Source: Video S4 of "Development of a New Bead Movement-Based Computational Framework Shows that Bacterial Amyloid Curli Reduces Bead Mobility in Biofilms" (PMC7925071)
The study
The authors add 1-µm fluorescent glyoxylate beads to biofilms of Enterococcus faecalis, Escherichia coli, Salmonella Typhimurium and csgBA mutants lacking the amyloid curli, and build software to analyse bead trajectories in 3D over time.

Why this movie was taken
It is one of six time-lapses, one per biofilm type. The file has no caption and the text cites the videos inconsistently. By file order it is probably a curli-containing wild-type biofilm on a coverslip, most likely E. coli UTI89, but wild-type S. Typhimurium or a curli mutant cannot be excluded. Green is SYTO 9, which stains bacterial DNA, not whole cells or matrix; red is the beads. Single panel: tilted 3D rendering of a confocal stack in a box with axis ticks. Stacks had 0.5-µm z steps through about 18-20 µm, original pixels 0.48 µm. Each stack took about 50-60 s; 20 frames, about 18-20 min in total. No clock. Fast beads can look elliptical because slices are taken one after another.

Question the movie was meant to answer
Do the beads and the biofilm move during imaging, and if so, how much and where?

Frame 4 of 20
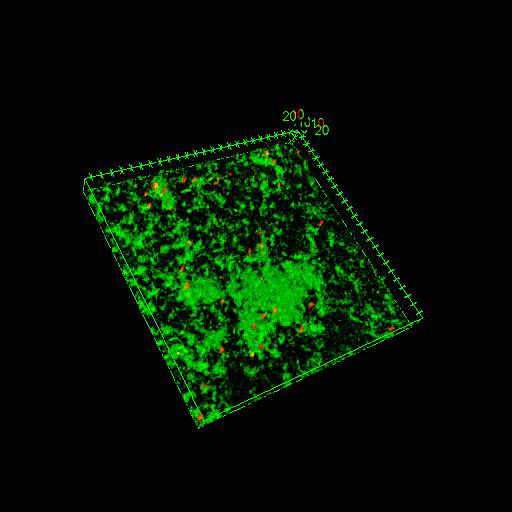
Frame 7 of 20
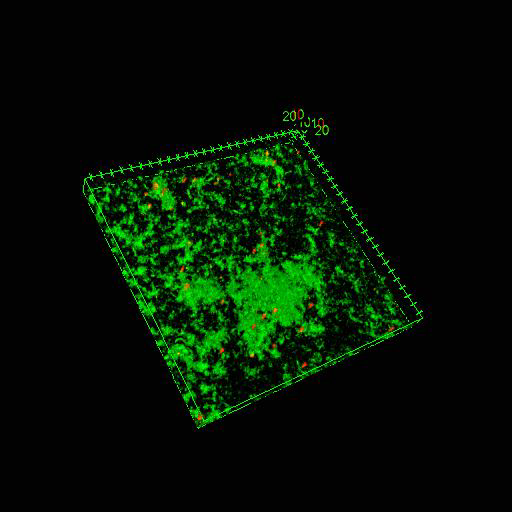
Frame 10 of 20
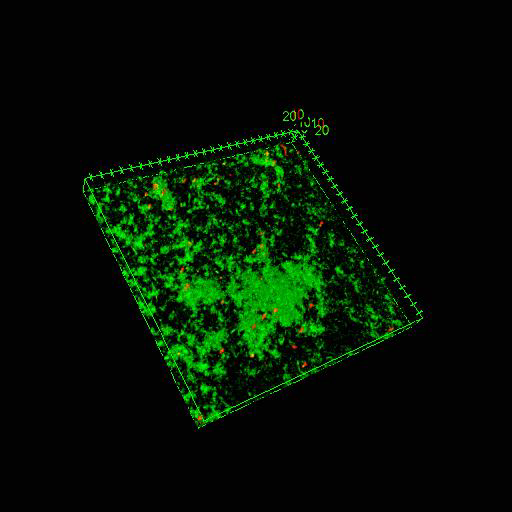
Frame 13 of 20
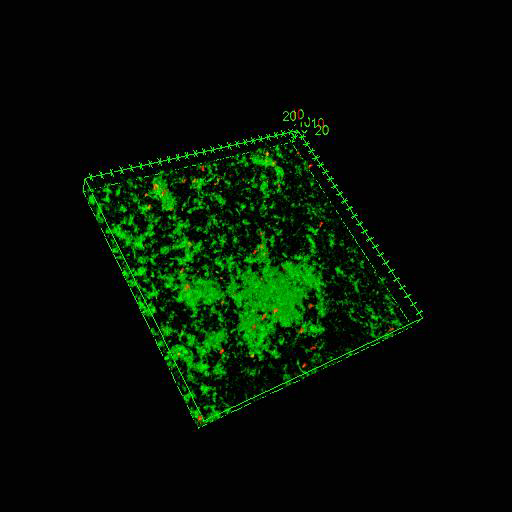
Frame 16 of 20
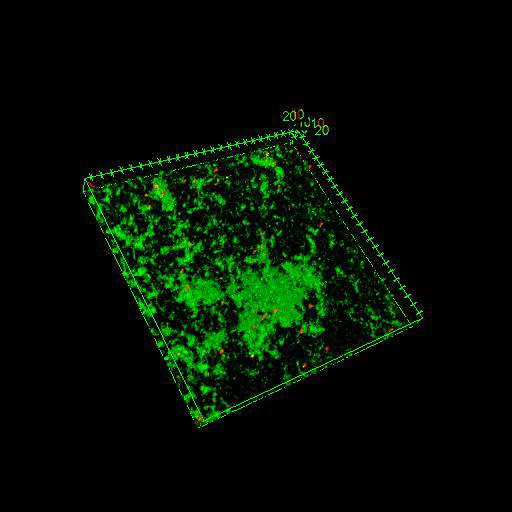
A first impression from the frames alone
Loose beads in separate places move broadly the same way past a stationary biofilm. Seen: linked mobile beads mostly step from the smaller cluster's side toward and past the large cluster, while held beads and both clusters share only a small displacement. A stretched bead near the lower tip in frame 3, the bead at the tip in frame 4 and the one beside the small clump in frame 5 also fit this direction, if they are one particle. Known: free diffusion has no shared direction. Inference: the liquid creeps over the biofilm, probably through evaporation, heating or settling of the sample, so bead displacement here may report flow as well as biofilm mechanics. This could bias any bead-mobility comparison between strains.

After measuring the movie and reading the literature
Loose beads drift one way past held biofilm
In one movie of a Salmonella biofilm lacking curli, most loose beads (7 of 9 in an automatic count) travel the same way, up to about 100 µm, while the biofilm and held beads shift only 1-3 µm, so liquid is probably creeping through a chamber the authors describe as having no flow.

Beads placed on a biofilm are meant to report how firmly the matrix holds them. What could not be tested comes first: there are no 3D stacks, replicates, bead-only chamber or comparison of seals. The flow proposed here is therefore inferred from bead motion in one projected movie, and its cause is untested.

Most beads stay put. Among those that move more than 5 µm, an automatic count finds 7 of 9 going to screen right, and between 6 of 8 and 10 of 11 at other settings that gave eight or more tracks. The summed displacement exceeds all 400 frame shuffles at every setting; the rightward fraction alone is significant in only two of six. A correlation that needs no linking shows the same bias. The longest track passes the large cluster's lower tip and covers more than 100 µm, growing faster than diffusion. Beads enter near the left and back edges, cross part of the field and sometimes stick. The biofilm and 14 of 14 held beads shift only 1-3 µm, in another direction, so stage drift is excluded.

The best reading is slow liquid flow past an anchored biofilm. Apart from its drift, the longest-tracked bead jitters about as a free bead in water should (inference). Green cells do not confirm the flow: their steps are barely biased.

Fig 1B and the supplement name this movie the S. Typhimurium curli mutant, not a curli-containing wild type. The paper states that there is no flow and that differing paths argue against flow pulling beads one way. This movie argues against that statement for its loose beads. It does not show that the paper's curli result is wrong. In Fig 6E and S8E speeds stop near 0.20 µm/s, about where a 10-pixel linking limit would cut them at 25 s per frame (inference), and 22 of 32 steps of six drifting tracks exceed that limit. Fast drifters may therefore have been split or lost. The E. coli curli mutant has many moving beads and no clear shared direction; wild-type movies have too few loose beads to test.

That drift contaminates bead tracking is known, as is bias from convection. What remains is a modest new case: directed motion in a movie whose paper rules it out. The deciding test is to compute the mean displacement vector of the authors' 3D trajectories, loose and held beads separately, in every replicate, with a larger linking limit, and repeat with beads over bare glass in the same mount.

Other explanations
1. Diffusion that happened to align: about 5%. For: step sizes diffusion-like; rightward fraction p 0.085-0.17 in 4 of 6 settings. Against: A goes over 100 µm where I expect about 23 µm rms per axis; summed displacement beats all 400 shuffles.
2. Stage, focus or rendering drift: under 2%. Against: held beads and green pattern move 1-3 µm, in another direction.
3. Wrong links: about 5% for the whole effect. For: one-step tracks B, E. Against: link-free correlation has the same bias; automatic linking recovers A from f1 to f18.
4. Settling down a tilted slide: about 2%. Settling of a 1-µm polystyrene bead is about 0.03 µm/s (calculated), below the drift.
5. Local gel creep or carriage by cells: about 6%. For: a few green objects creep, 5 of 6 long tracks right. Against: green step bias within about 2 null SD on x; the surrounding biofilm is still.
6. Evaporation/leak, relaxation after mounting or heating as source of the flow: not separable; the authors argue against laser heating.

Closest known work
Nearest: PMC3545843 (opened, passages): oriented drift is common in bead tracking and is removed with a reference bead or mean trajectory. Same: directed motion contaminates bead statistics. Differs: drift of sample versus frame; here held and loose beads differ, so a held-bead reference would not remove it.
PMC7925071 (source, opened): same movie, states no flow.
PMC8478152 (opened, passages): laser-induced convection biases particle tracking. Differs: open liquid, no biofilm, motion along z.
PMC5460257 (opened, passages): 1-µm beads in Pseudomonas biofilm split into confined and mobile, bulk-liquid zones separated; no shared drift in passages read.
PMC7864955 (not opened, abstract only): particle tracking in biofilms.
Left as new: only that this published movie contains directed bead motion that its paper rules out.

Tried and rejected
Claim that flow explains the mutant's excess mobility: narrowed. Figs 6E/S8E and the linking limit suggest fast drifters are poorly represented in the published numbers, and sm007 shows many moving beads without clear shared direction.
Alignment p values of hand-picked tracks: dropped as main evidence, because selected; replaced by automatic counts.
Green cells as independent tracers: correlation right-biased at lags 2-3 but about even at lag 1; steps 54-55% right, x bias 1.3-1.8 null SD; 5 of 6 long tracks right. Does not confirm flow. Green antisymmetry in a check is mostly the shared shift.
sm006/sm007 tests use one image per apparent plateau of re-encoded files; sm007 gave 28-29 plateaus rather than 20, so some states may be duplicated or partial.
Automatic linking made an implausible backward link in f12-13.
Literature searches on flow in sealed slides found nothing close.

